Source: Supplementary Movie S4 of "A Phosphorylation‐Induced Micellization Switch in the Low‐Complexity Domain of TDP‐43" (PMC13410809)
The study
The authors ask how phosphorylation of the C-terminal end of the purified, disordered TDP-43 LCD (residues 267-414) affects its self-assembly, using simulations, light scattering, electron microscopy and fluorescence imaging.

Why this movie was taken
It films the kinase-treated protein in a test-tube-type assay; there are no cells. The well holds 50 µM LCD with the kinase CK1δ (1:10) and ATP, in 150 mM NaCl at room temperature. About 1 in 5000 molecules (10 nM) is an A366C LCD carrying the dye LD655, shown in false-colour red, so red reports where LCD is. The glass was coated with Pluronic to limit protein sticking and surface nucleation. Filming began after 1 h of reaction in the well; the printed clock starts then. Single-plane spinning-disk confocal at the chamber bottom, one frame per 60 s for 60 min, single panel, field about 222 µm wide. Scale bar 50 µm.

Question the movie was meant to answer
How is the labelled, kinase-treated LCD distributed in the well, and does this change over the hour?

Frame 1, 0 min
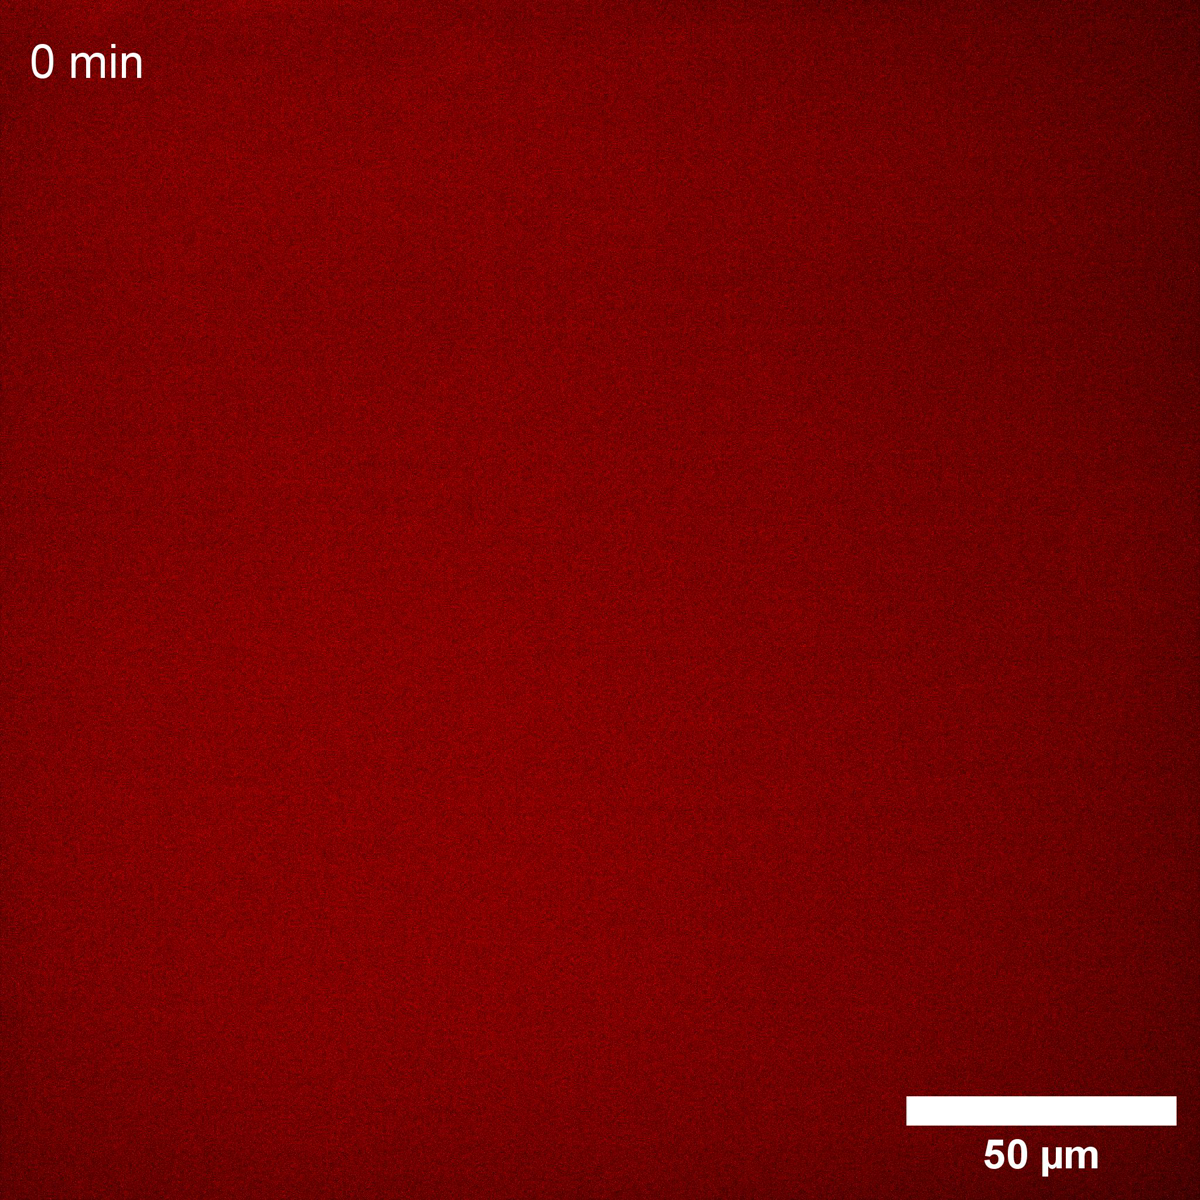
The TDP-43 LCD is at this moment spread evenly through the solution just above the glass, with no micrometre-scale droplets, clumps or fibrous aggregates. LD655-labelled LCD gives a featureless signal across the field and in the close-up; the gentle dimming toward the edges is probably uneven illumination, not a protein gradient.

The LCD is a disordered chain that, in other work, self-associates through aromatic and aliphatic contacts and a short, transiently helical segment. At tens of micromolar with salt, the unmodified domain typically condenses into protein-rich droplets, which can age into solid aggregates. Here CK1δ uses ATP to add phosphates to serines and threonines, many near the C-terminus. Each phosphate brings negative charge to a chain whose net charge is slightly positive, so it could either weaken or strengthen attraction between chains, depending on how many are added and where.

The chains have already had an hour with the kinase, and dense droplets would tend to sink into this plane, so their absence suggests that the LCD is soluble under these conditions. The dye reports location, not phosphorylation, and clusters below the resolution limit could be hidden. The next hour tests whether this mixed state lasts or assemblies form slowly.

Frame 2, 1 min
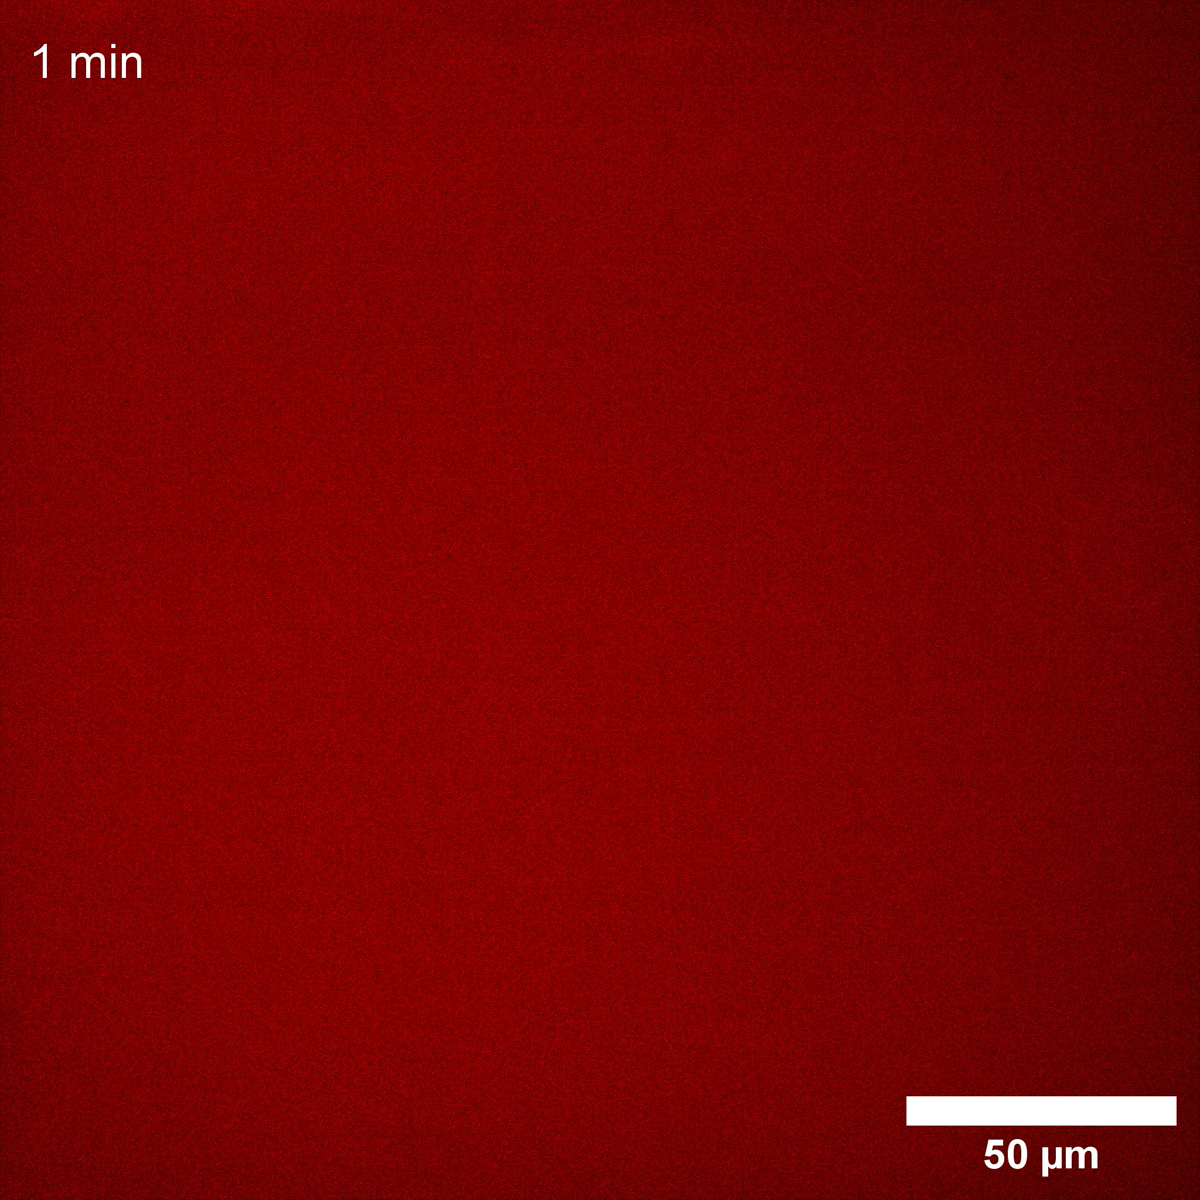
The LCD stays evenly dissolved over this minute: no droplet, cluster or fibrous aggregate appears, and none settles onto the coated glass from the solution above. The labelled protein is about 4% brighter than at 0 min, but it brightens across the whole field at once. That is probably the illumination settling, since protein arriving in a minute would hardly do so everywhere together.

One minute is a short test of slow aggregation, but it does say something about droplets. Individual chains should diffuse roughly 100 µm in this time, so the protein has had ample opportunity to meet and mix, and micrometre-sized droplets already present just overhead could probably have drifted into this plane. Their continued absence fits a solution in which contacts between kinase-treated chains are too weak or short-lived to build a visible dense phase. Without an untreated well here, the movie alone cannot credit this to phosphorylation.

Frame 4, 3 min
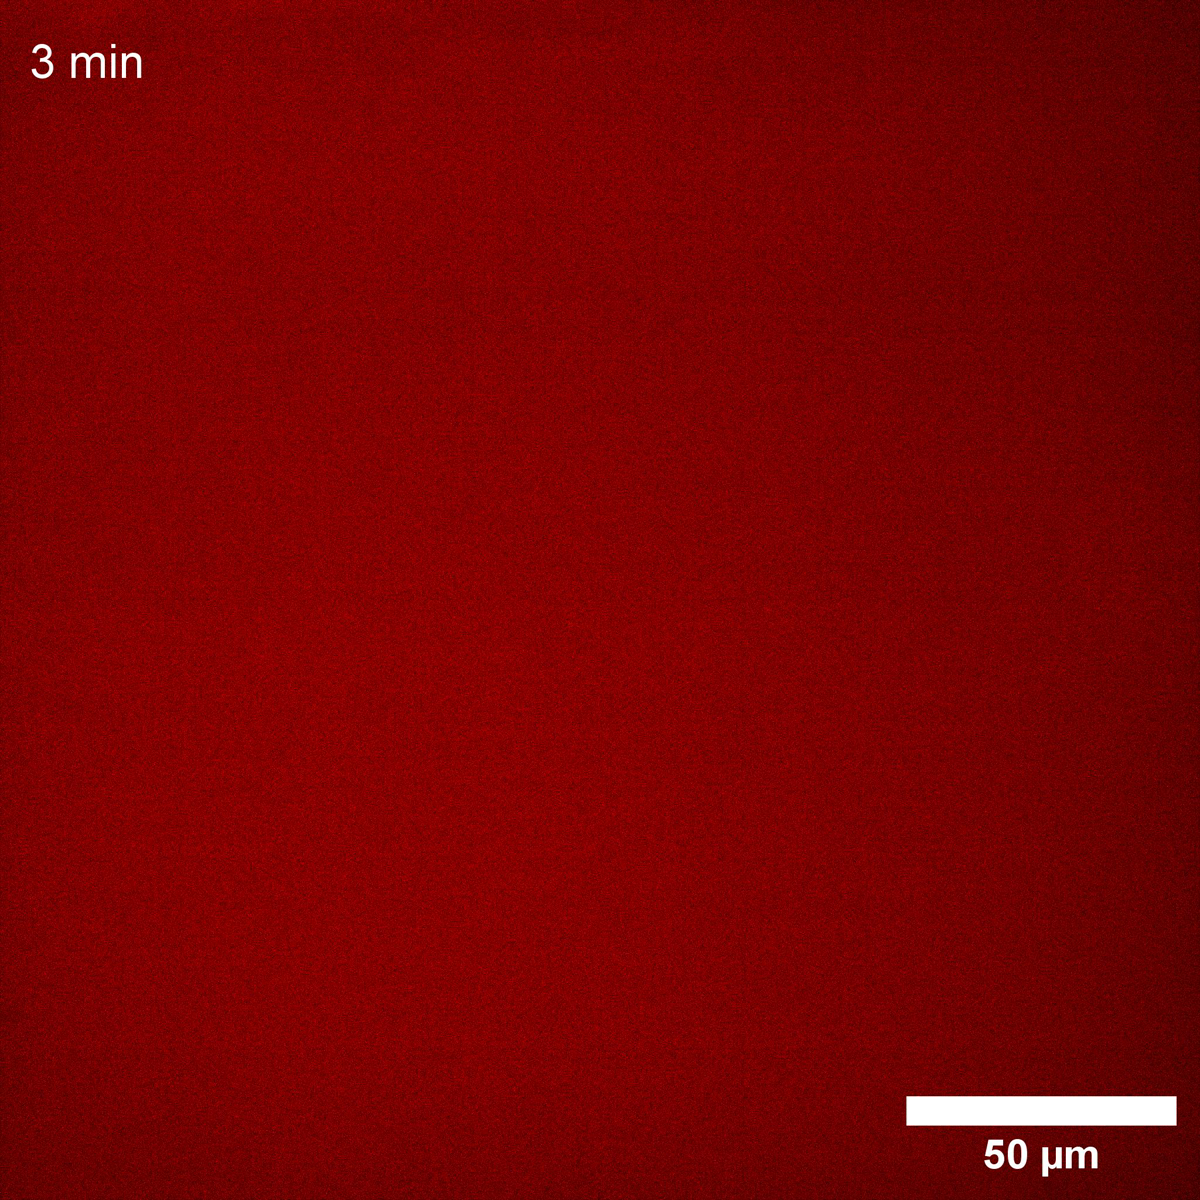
The LCD remains dissolved through 3 min, with no droplets or fibrous aggregates forming in the solution or on the coated glass. The labelled protein still gives a smooth signal, but that signal falls by about 1% from 1 to 3 min over the whole field.

A fall of this kind has several possible causes. If chains were joining a dense phase on the walls or higher in the well, the dissolved pool here would drain, although diffusion from aggregates millimetres away takes an hour or more, so only a nearby sink could act this fast. Slow sticking of protein to surfaces close by, bleaching of the dye, or drift of the illumination would also dim the field. After the unexplained brightening of the first minute, drift is the simplest reading. Whatever the cause, no assembly is visible in this plane, although three minutes is too short to exclude slow nucleation of solid aggregates.

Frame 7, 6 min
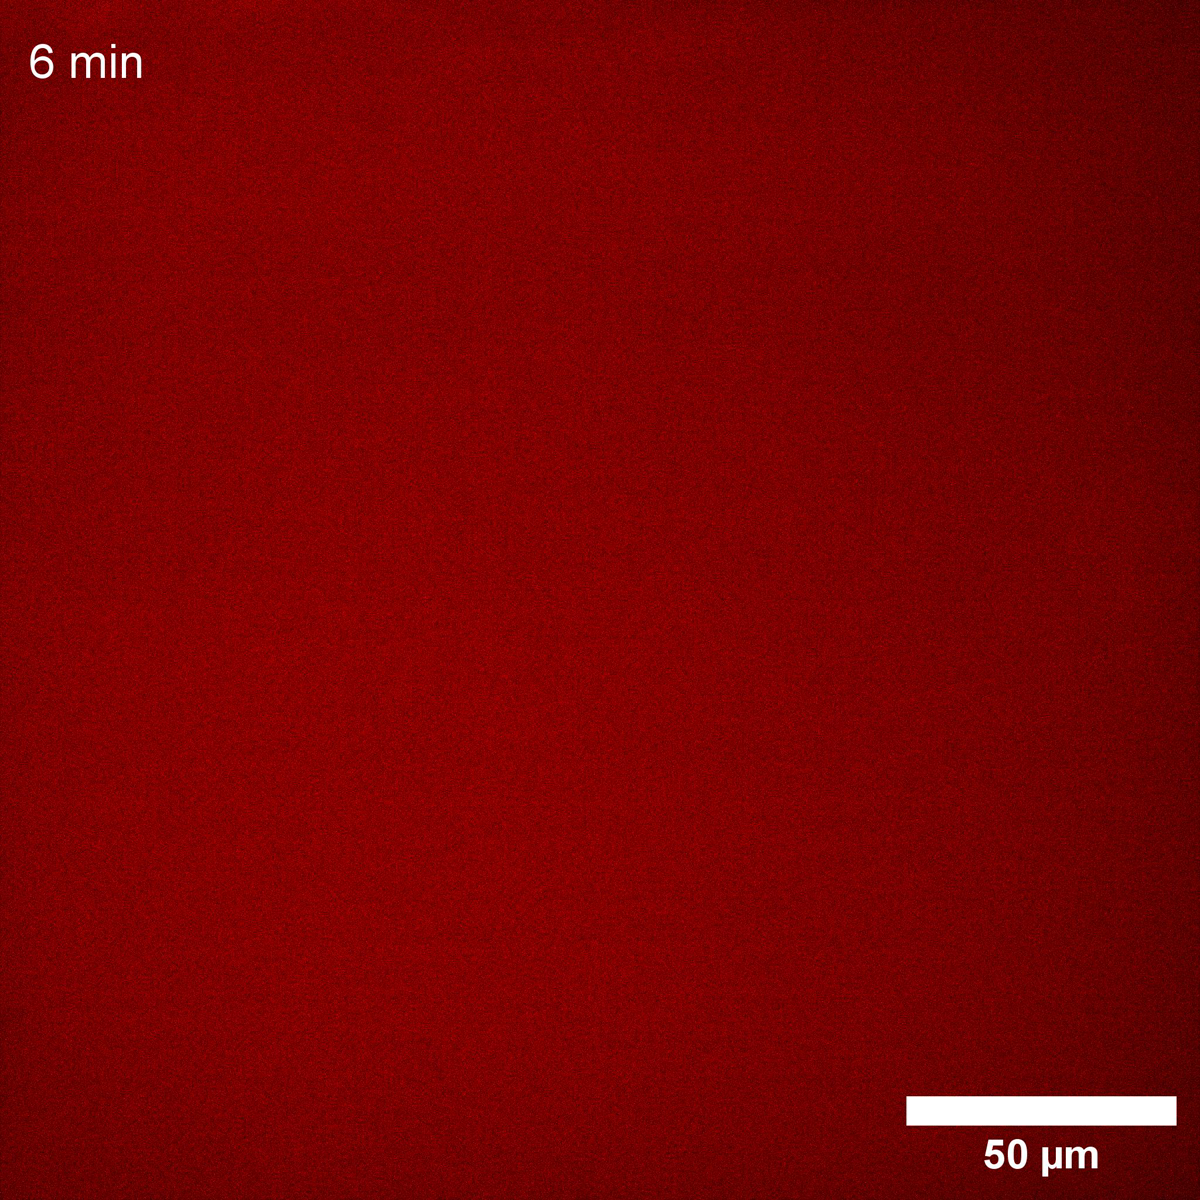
The TDP-43 LCD stays dissolved from 3 to 6 min: no droplet or fibrous aggregate appears, even briefly, in the solution at the chamber bottom or on the glass. The labelled protein keeps its smooth distribution while its overall signal continues to slip, by about another 1% in these three minutes.

In six minutes a freely diffusing chain of this size should wander roughly a couple of hundred micrometres, about the width of the field. The molecules now in view have therefore probably largely exchanged with their surroundings, so the uniformity likely represents a larger volume than this thin optical slice. The same exchange makes bleaching within the field a weaker explanation for the dimming, because fresh dye keeps arriving between the once-a-minute exposures; illumination drift or slow loss of protein to nearby surfaces remain. CK1δ may still be adding phosphates, but any further modification has not visibly changed the LCD's solubility.

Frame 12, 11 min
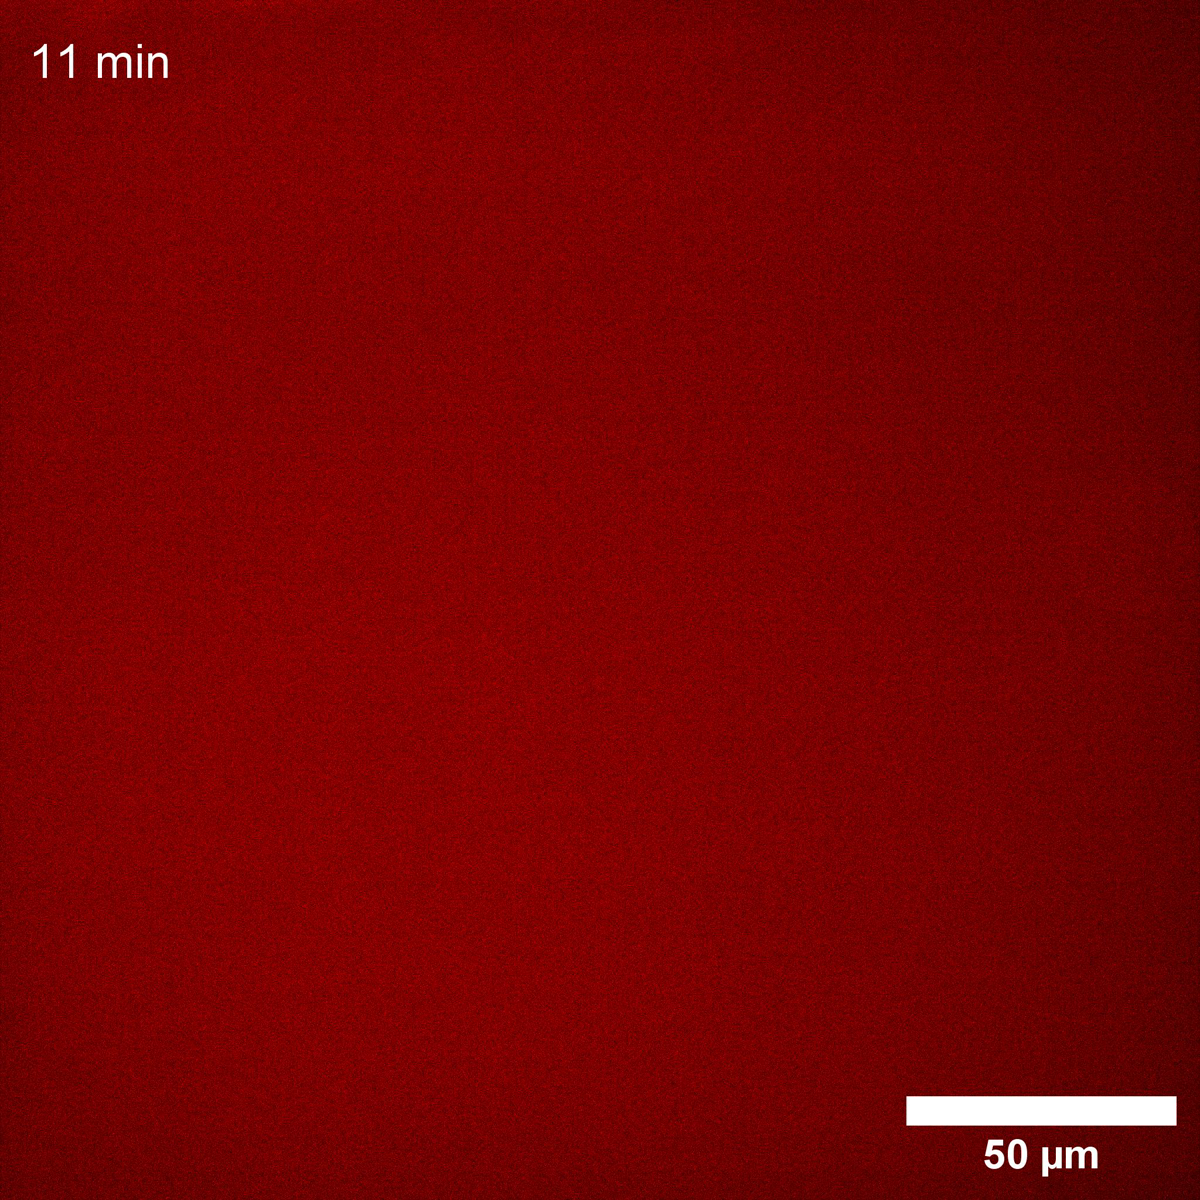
The TDP-43 LCD stays dissolved from 6 to 11 min, now about 70 min into the kinase reaction, with no droplet or fibrous aggregate forming in the solution or settling on the glass. One faint speck under a micrometre wide stands out at 10 min, about a third brighter than the solution, at a site where a weaker trace lay already at 3 min. A speck that keeps its place is probably a tiny cluster or particle stuck to the glass; it is barely visible again at 11 min, so it is not growing. A similarly faint spot at 8 min lasts a single frame. The overall signal slips by about another 1%.

The sparse labelling limits what this can exclude. Droplets of unmodified LCD in other work hold the protein at many times its concentration in the surrounding solution, so even one dye per 5000 chains should make a micrometre-sized droplet stand out. An oligomer of tens or hundreds of chains, however, would usually carry no dye at all. The movie therefore argues against a visible dense phase, but small clusters or early aggregation nuclei could exist unseen. If such nuclei are present, none has yet grown into a visible droplet or fibre.

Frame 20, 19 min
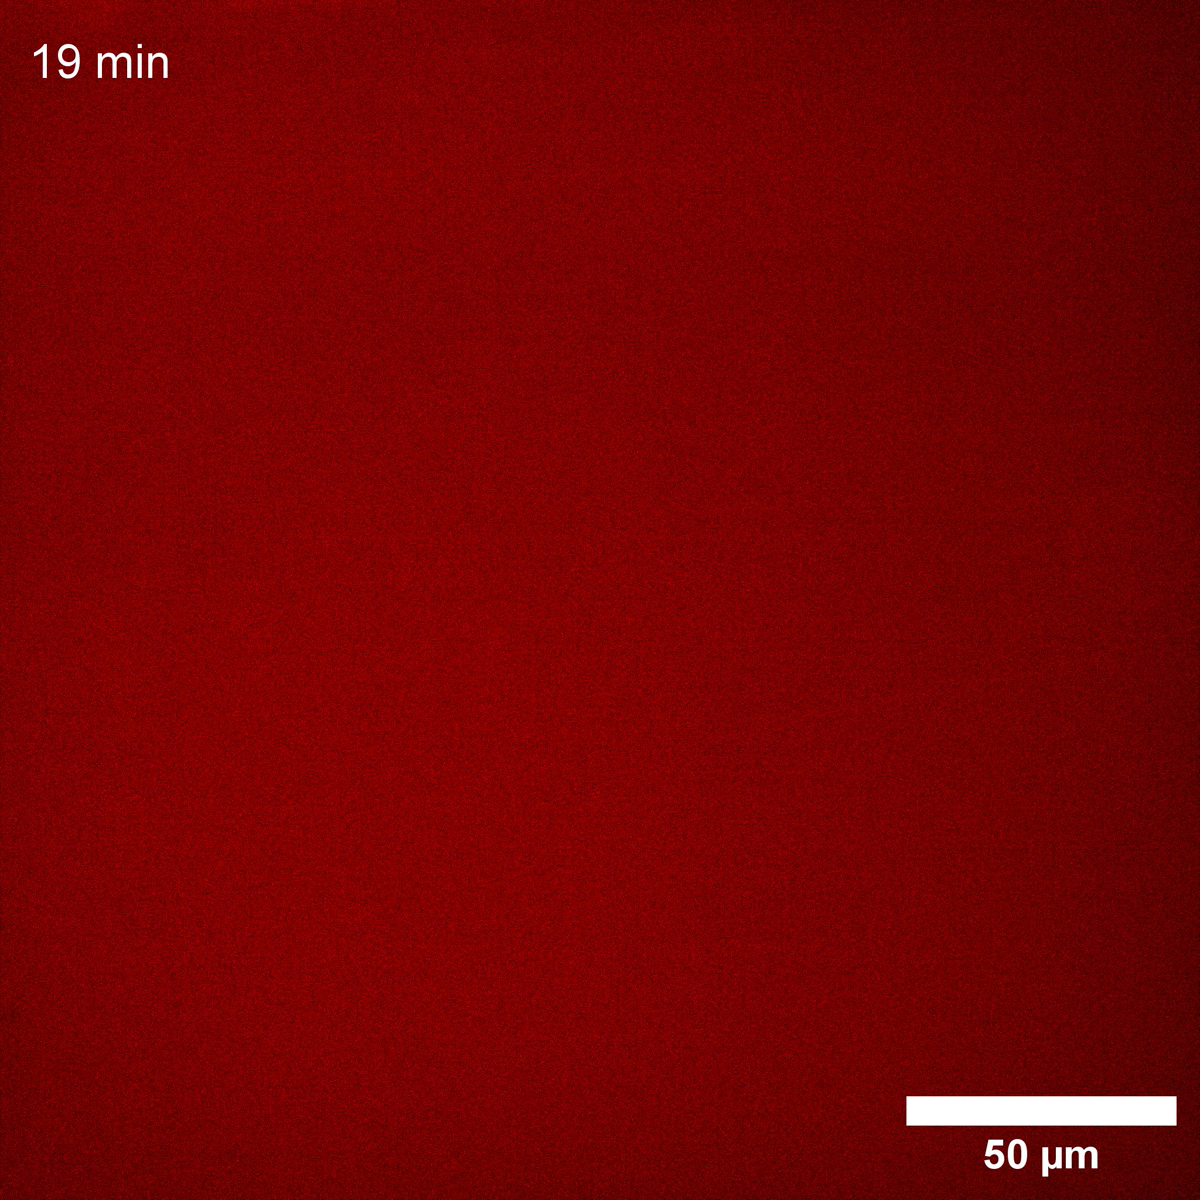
The TDP-43 LCD stays dissolved from 11 to 19 min, nearly 80 min into the kinase reaction, with no droplet or fibrous aggregate appearing in the solution or on the glass. The stationary speck seen at 10 min is just detectable at 12 to 14 min and then fades toward the noise, so it does not act as a seed for visible growth. The overall signal slips by a little under 1%, more slowly than at first.

This bears on how charge might act as phosphates accumulate. The unmodified LCD carries a net charge of about +3, and in other work replacing two or four C-terminal serines with aspartate takes it to +1 or −1, yet at 150 mM NaCl these variants still condense almost as readily (PMC10996529). Merely crossing neutrality therefore need not dissolve the LCD. If phosphorylation is responsible here, the chains probably carry more phosphates than that, or the stronger charge and hydration of real phosphates matters. They may have passed through a lightly phosphorylated, still sticky state during the unfilmed first hour. The dye cannot tell these apart.

